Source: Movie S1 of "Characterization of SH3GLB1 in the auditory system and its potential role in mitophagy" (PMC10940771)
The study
The authors inject antisense morpholinos against sh3glb1a (a splice-blocking one, E4I4-MO, and a translation-blocking one, ATG-MO) or a control morpholino into one-cell zebrafish embryos, and examine the inner ear and lateral line, blood vessels, heart and circulation, and somites.

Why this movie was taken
It is the control-morpholino reference for a set of three heart movies, the other two being of E4I4-MO and ATG-MO fish. One live fish is seen from the side, head to the left, in a single panel of transmitted light, with no fluorescent marker visible. Dark patches are natural pigment. The age is not stated for the movie; related still images are at 2 days post fertilization. Frame interval, playback speed and scale are not given, and some frames are repeats.

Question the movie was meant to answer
What do the heart and its movement look like in a control-injected fish, for comparison with the knockdown fish?

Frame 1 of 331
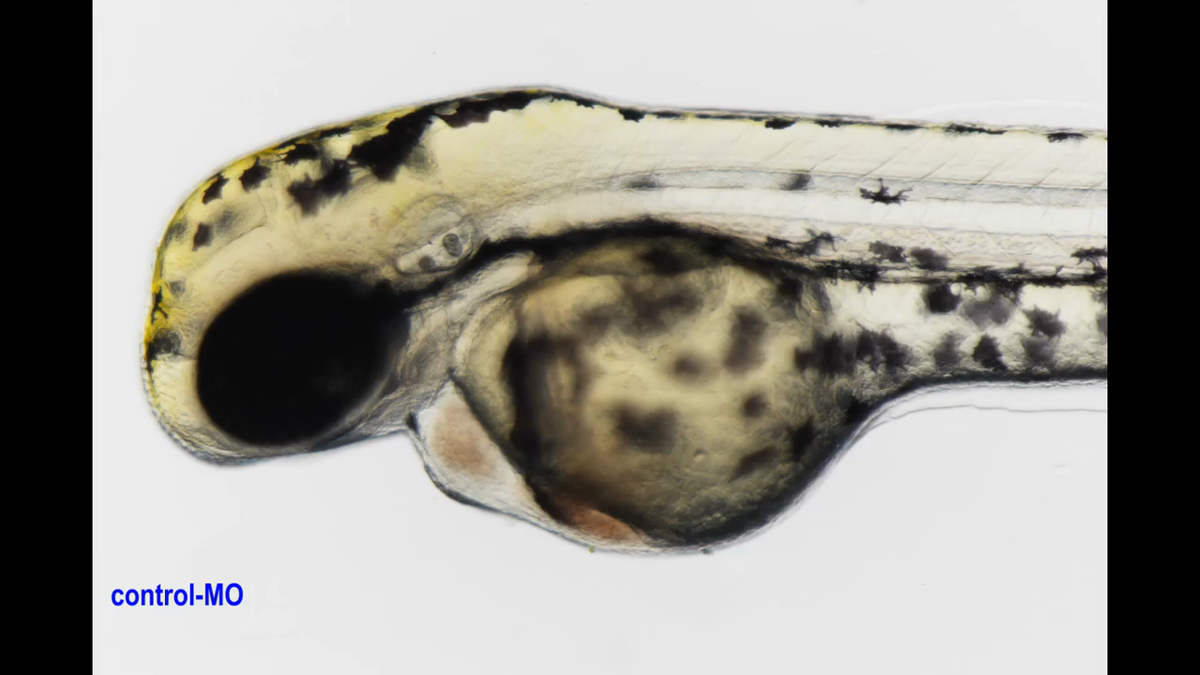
The embryonic zebrafish heart is a pump of cardiomyocytes lined by endocardium, enclosed in the pericardial cavity between the head and the yolk. Blood from the body drains over the yolk in the common cardinal veins, enters through the sinus venosus, and passes through atrium, ventricle and outflow tract to the gill-arch arteries and aorta. In zebrafish generally, pacemaker cells at the venous end start each wave of depolarization, and calcium entry drives contraction of the atrium, then the ventricle.

Here the heart contains blood: hemoglobin in the red cells tints a rounded pool inside the pericardial cavity, so at least one chamber is filled. A second pool lies along the ventral yolk, where venous blood normally collects on its way to the atrium. The chamber boundaries are indistinct, and one frame cannot reveal rhythm or direction of flow. The pericardium is not obviously swollen, and the straight trunk and ear with two otoliths suggest healthy development, consistent with about 2 days.

SH3GLB1 (Bif-1) is a membrane-curving protein linked to autophagy and mitophagy, which may matter to mitochondria-rich cardiomyocytes. The control morpholino should leave sh3glb1a expression intact, so this beating pattern becomes the reference for the knockdowns.

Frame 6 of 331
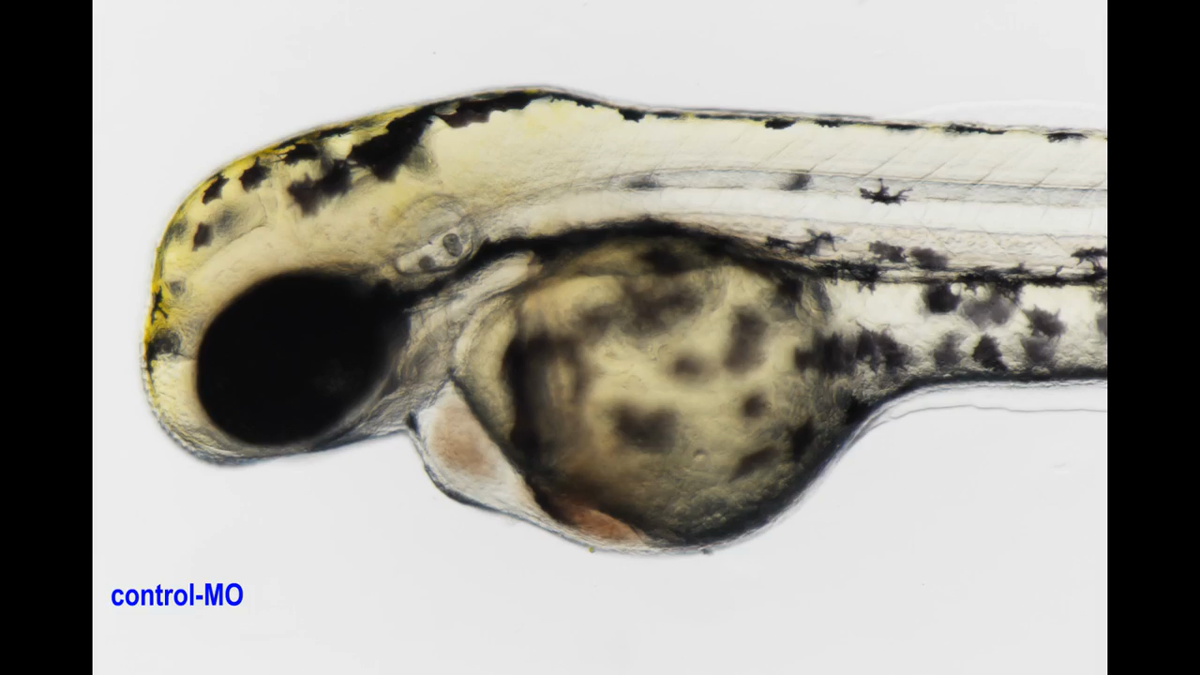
The heart shows no visible change: the blood-filled chamber keeps the same outline and hemoglobin tint, and the venous pool along the ventral yolk neither empties nor swells. The cardiomyocytes therefore appear in the same contractile state in both frames.

This should not be read as a pause in the heartbeat. In other zebrafish at about 2 days, the heart beats roughly two to three times per second, so at ordinary video speed five frames would span a good part of a cycle and the chamber should change shape. Because this movie contains repeated frames and its timing is unknown, the likeliest explanation is that the same moment is shown twice. Sampling the same phase of two beats is also possible, though so close a match makes it less likely. Rate, rhythm and atrium-to-ventricle sequence in this control fish remain unmeasured.

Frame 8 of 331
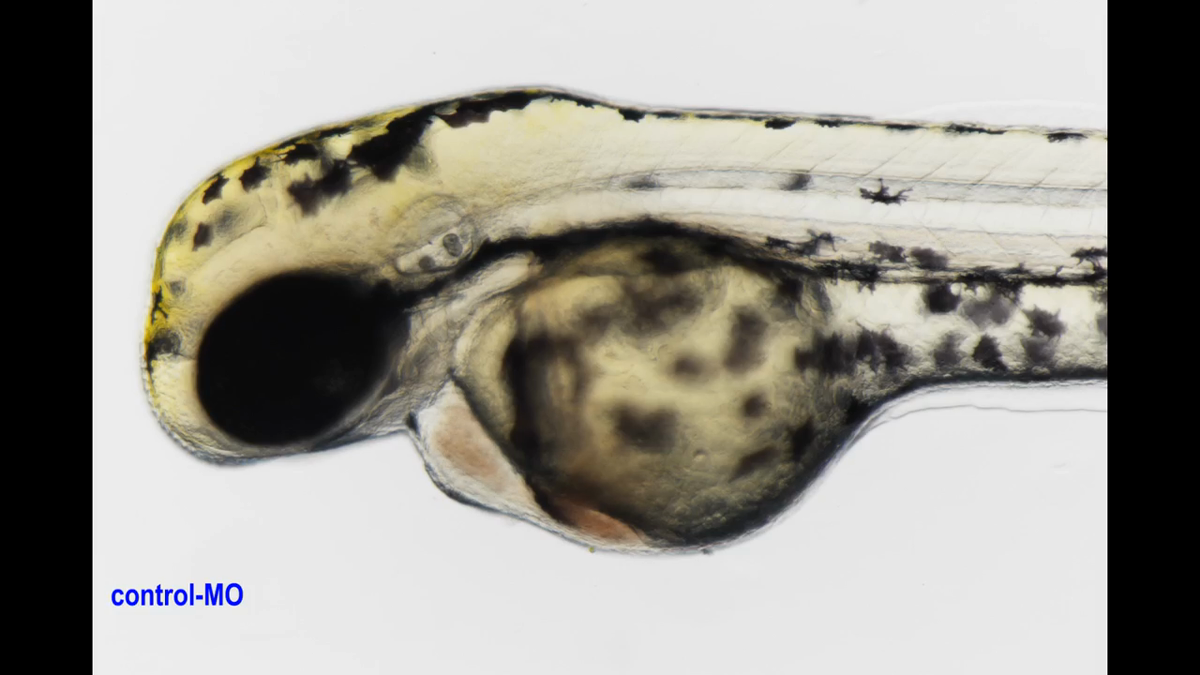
The heart is beating: from one recorded moment to the next its blood pool changes from a compact, rounded mass to a longer, slanted one, thinning slightly at the front of the pericardial cavity and reaching further along the yolk toward the venous end. The pericardial wall, otoliths and trunk stay nearly still, so the myocardium is moving the blood rather than the fish shifting. Frames 1 to 7 hold a single moment, which explains the earlier stillness; the change itself may have taken anything up to that hold, so its speed cannot be read.

Blood has returned to the venous end, which would fit an atrium refilling. The front of the pool is only a little paler, so a clear ventricular emptying is not shown; an emptying and refilling could have passed unrecorded between the two moments. Atrium and ventricle overlap from the side and no valve is visible, so the phase is a guess. A heart swinging on its attachments as it contracts could contribute. The venous pool along the ventral yolk remains full, showing no obvious loss of blood supply to the heart.

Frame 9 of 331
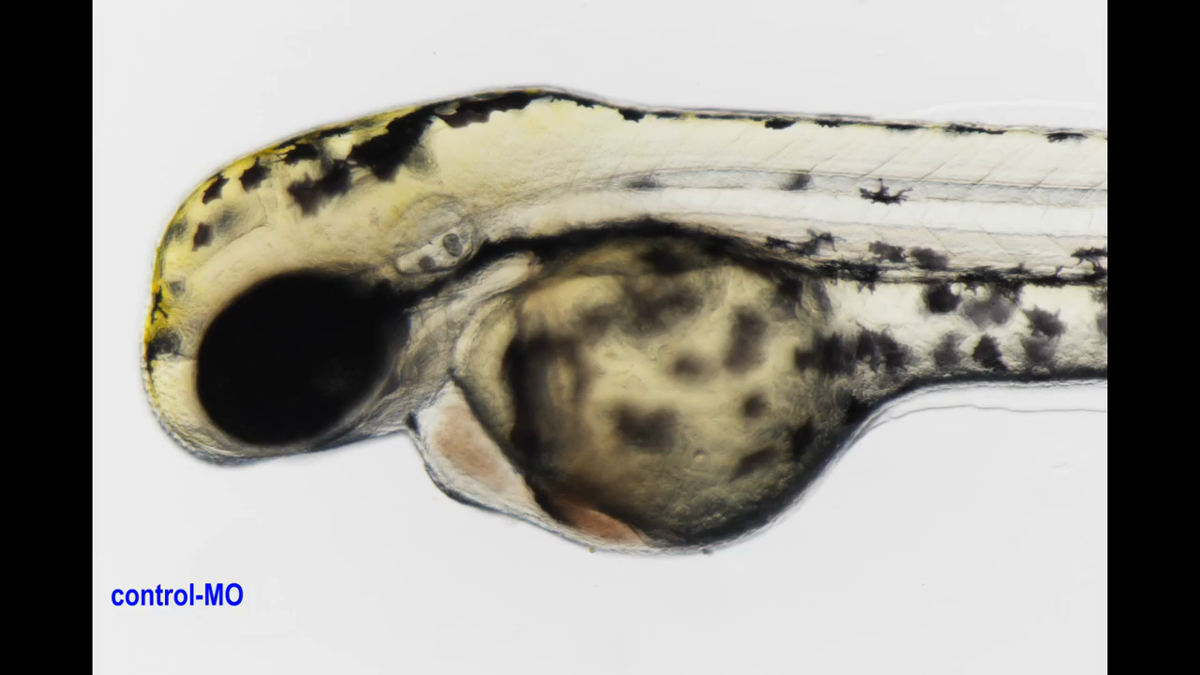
The heart holds the same configuration it had in frame 8: its blood pool keeps the slanted outline reaching toward the venous end, and the venous pool along the ventral yolk stays equally full. No contraction, filling or blood transfer can be read from this interval.

Because the heart changed shape clearly just before, this is most likely the same moment shown twice. A brief hold at the turning point between contraction and relaxation, when chamber volumes change little, could look similar, but red cells would probably still shift a little within the pool, and no such shift is seen. The match therefore is not evidence of a pause or conduction block in this control fish, and it does not settle which chamber was filling in frame 8.

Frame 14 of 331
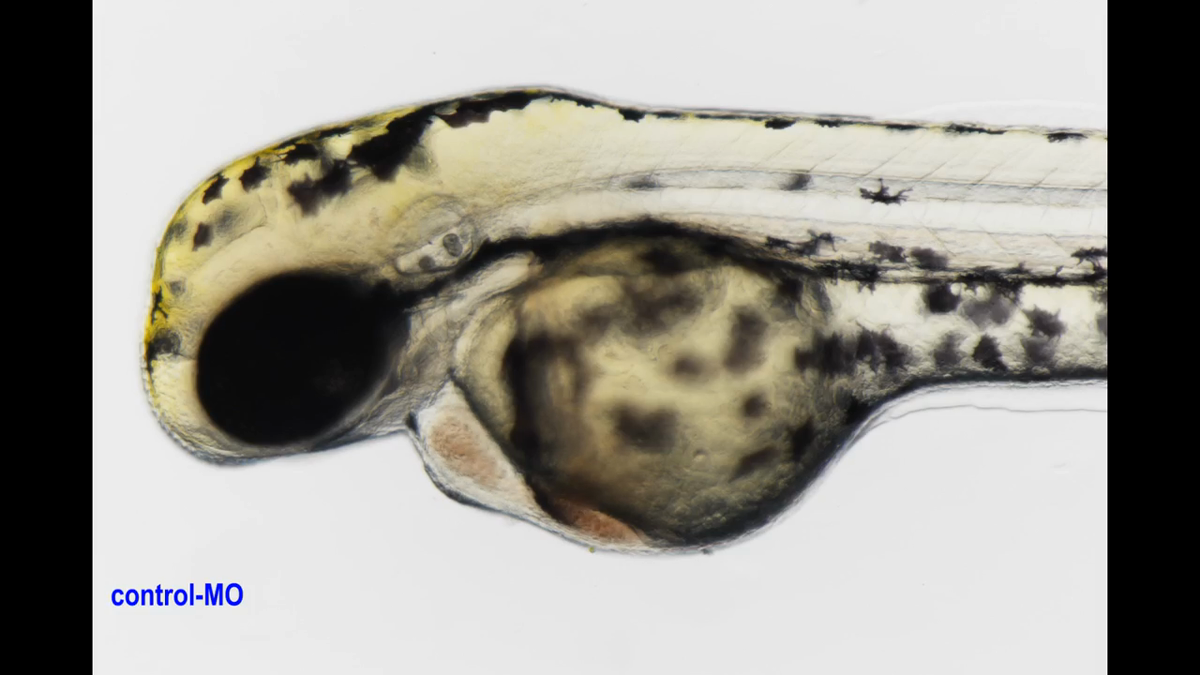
The heart has reached a moment when its blood is moving more slowly. Red cells that merged into a smooth pool in frame 9 now show as separate grains, both in the heart and in the venous pool along the yolk. The otoliths and pericardial wall are equally sharp in both frames, so the smoothness was probably motion blur from flowing cells, although video compression could also smooth faint texture. Blurred flow in frame 9 would further favour a repeated frame there over a true hold between contraction and relaxation.

The intracardiac pool keeps its slant but is slightly more compact, with a clearer front edge, so the chamber has changed only modestly. Blood probably slows near a turning point of the cycle, when contraction gives way to filling or the reverse; which one is unclear. Slowing in the venous pool too would fit inflow that pulses with the heartbeat. The grains are probably the nucleated primitive erythrocytes that fill zebrafish vessels at this age.

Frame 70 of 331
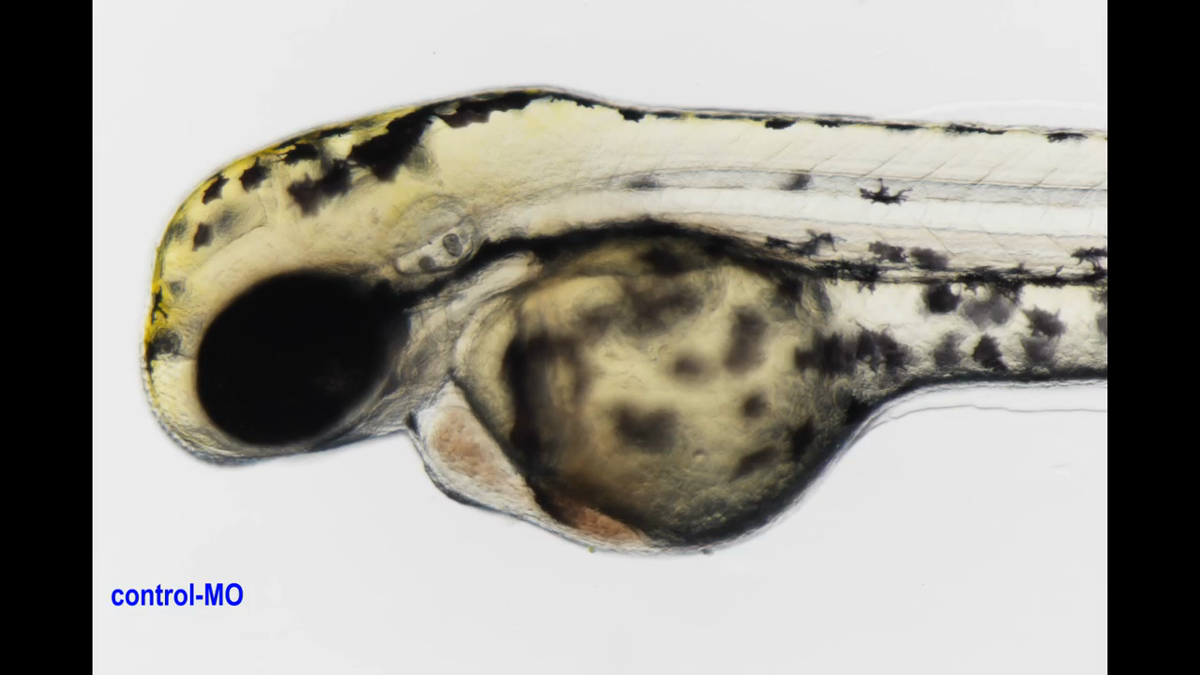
The heart keeps pumping and returns to essentially the same filled state after several beats. In three successive recorded moments ending here, the dense, grainy blood pool thins to two faint, smooth patches, one near the top of the pericardial cavity and one toward the yolk, and is then full again. The weaker hemoglobin tint means less blood lies in the light path, and the front wall of the pericardium and its yolk-side border both draw slightly inward with it. Cardiomyocyte contraction is therefore probably expelling red cells from the cavity while their rapid motion blurs the remainder. The two patches may be separate chambers, but overlap prevents assigning atrium and ventricle.

Grains resolve when the pool is full, so the slowing at frame 14 was probably near the end of filling. The venous pool persists throughout, indicating a continued reserve of blood for filling.

The similar full-chamber size and unswollen pericardium suggest stable output and no fluid accumulation. Each recorded moment is held for about six frames, so these three need not belong to one beat, and neither the speed of emptying nor the heart rate can be read from them.

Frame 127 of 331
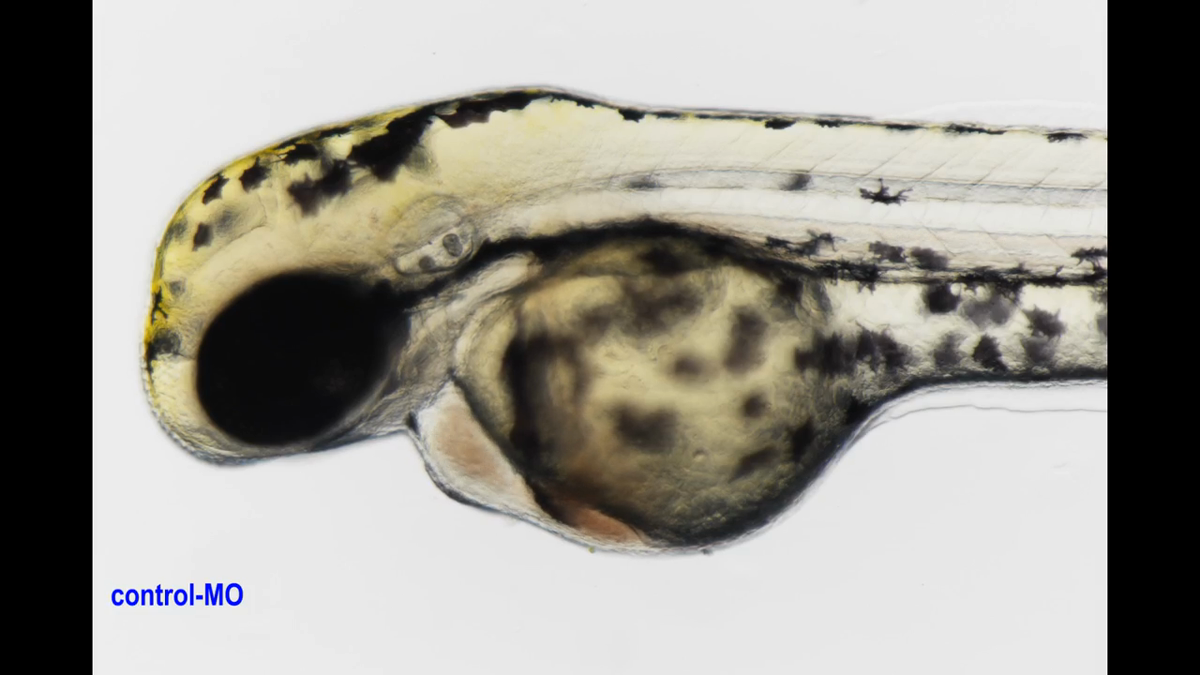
The heart is still working as a steady pump: after several more beats it fills to a similar size, the pericardium is not swollen, and the venous pool along the yolk remains full. The control fish therefore shows no sign of failing output, blood backing up or fluid accumulating.

The blood pool again passes through a pale state, around frames 95 to 100, when the front of the cavity loses much of its tint. At other moments it is compact, dense and drawn away from the venous end (frames 76 to 81), or long and full. One chamber probably empties after another, but overlap from the side still hides their boundary.

Red cells resolve as grains in the full pool at three separate moments. At frame 127 the pool is long and smooth, yet its front is still paler than when full, so the missing grain fits filling still under way and agrees with slow flow near the end of filling. The compact pool is dense but also smooth, so grain marks slow flow rather than simply more blood.

The pulse also reaches the trunk: in the vessel under the notochord, probably the dorsal aorta, red cells stand out around frames 107 to 112 and are blurred at 127.

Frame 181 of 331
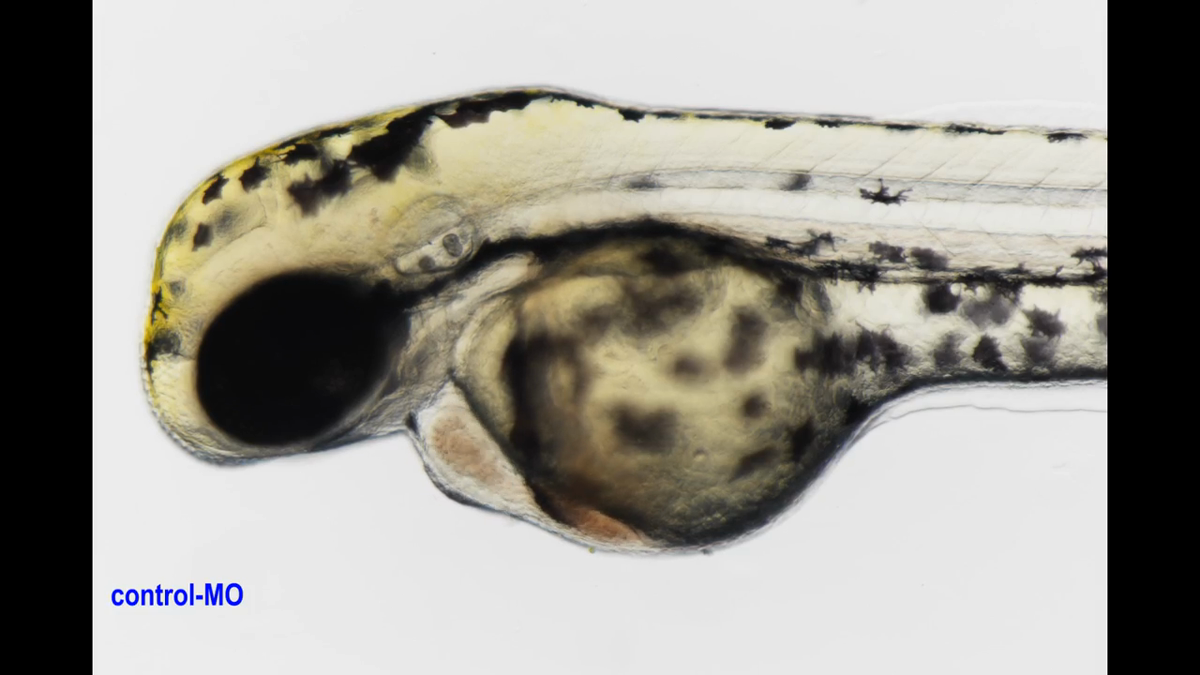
The heart sustains its pumping with no sign of decline: after several more beats the blood pool has a similar size, the venous pool along the yolk is still full, and the pericardium has not swollen. Inflow and output therefore appear to remain balanced in this control fish.

The emptiest state returns around frames 139 to 144, when the pool again thins to two faint patches and the pericardial walls draw inward, and a less extreme paling follows around 170 to 175. Between them the pool is refilled, grainy or compact. This probably reflects cardiomyocytes driving blood out while cells move fast, followed by refilling. The similar pale states across beats suggest that the heart empties to much the same extent each time.

Red cells are clearly resolved in four of the nine recorded moments since frame 127, always in a full pool. Slow flow therefore probably occupies a sizeable part of the beat, longer than the brief turning point I proposed. The order of events within one beat cannot be read directly, because successive moments may come from different beats. Chamber identity remains unresolved.

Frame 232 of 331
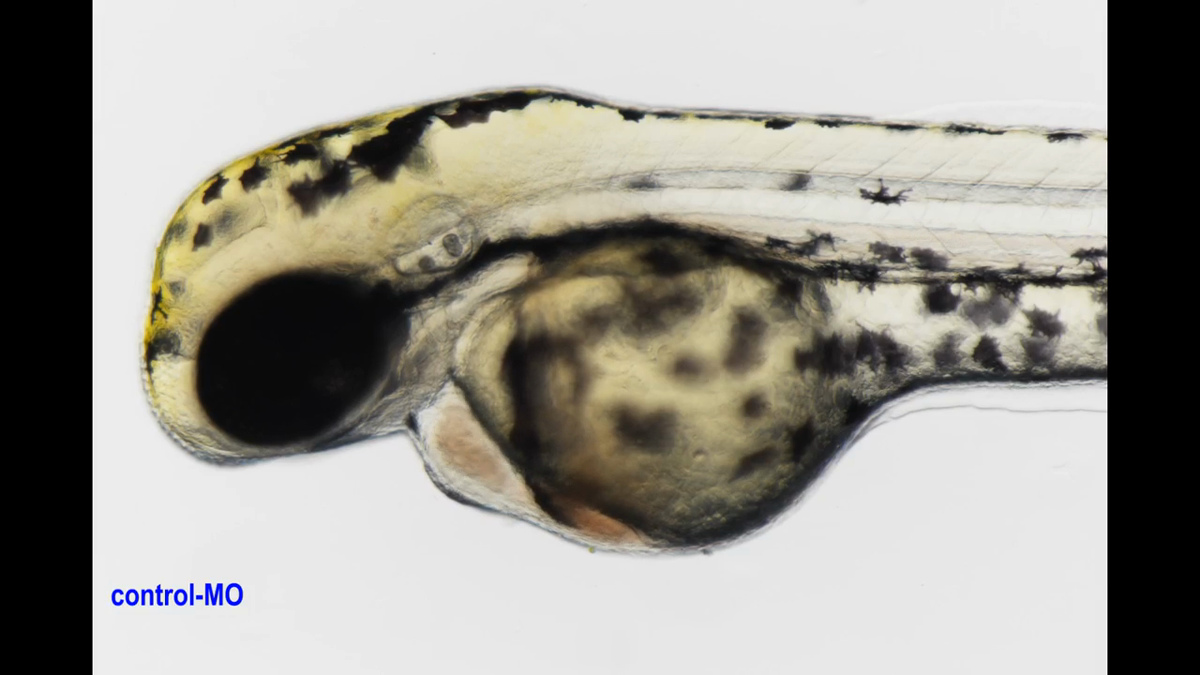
The heart's beat now shows a readable order, which hints at atrium driving blood into ventricle. The latest moments, a pale pool, a long grainy one, a compact one nearer the head and a long one again, span more than one beat and are not a sequence in themselves. Placed by phase on one steady rhythm, however, all moments so far form a smooth loop: a full, grainy pool draws away from the venous end and stays dense toward the head, then pales at the front while both pericardial walls move inward, then grows long and full again.

The withdrawal from the venous end is probably atrial contraction, and the paling probably ventricular ejection while the atrium refills. The full, grainy stage would be a slow-flow rest before the next atrial contraction.

A rhythm of about 15 frames per beat gives this order, but about 11 fits the sparse moments equally well and would reverse it. The first is favored because atrial contraction is followed by ventricular contraction in the embryonic zebrafish heart (PMC3751826), and because red cells in the trunk aorta blur with fast flow soon after the paling. Overlapping chambers, unseen valves and swinging of the heart remain alternatives. Filled size, pericardium and venous reserve show no decline.

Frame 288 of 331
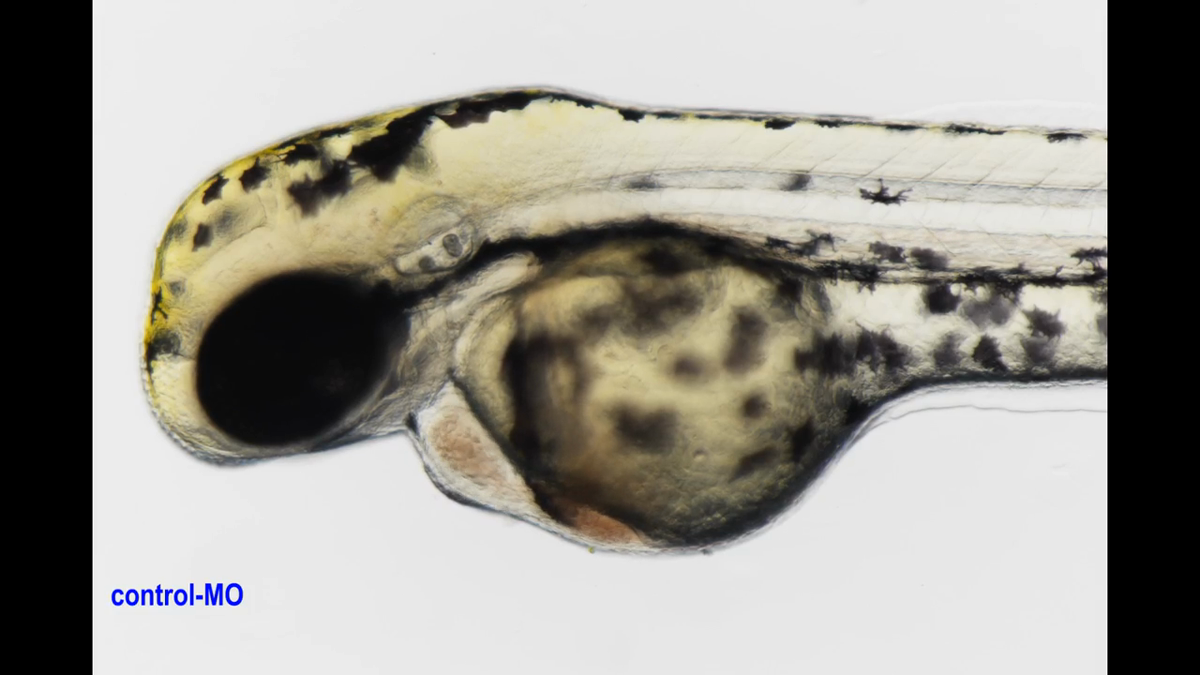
The control heart keeps the same rhythm it showed many beats earlier, which indicates a regular, coordinated contraction. Every state seen before returns in these moments: a pale pool with its remaining tint toward the yolk (frames 244 to 250), a dense, grainy full pool, and a long, smooth pool whose front is still filling (frames 275 to 282), followed by a grainy full one at the end. Cardiomyocytes probably expel blood during the pale phase and then relax, letting red cells return.

The long, grainy stage is better read as a full, slow-flow rest late in relaxation than as the main filling period, because the long, smooth moments on the filling side of the cycle already contain most of the blood.

Around frames 257 to 262 the pool has again withdrawn from the venous end while its front has begun to thin. That mixed state fits atrial emptying running directly into ventricular ejection, so it supports the proposed transfer, although chamber boundaries are still unseen.

The venous reserve and unswollen pericardium are unchanged, so pumping shows no visible decline.

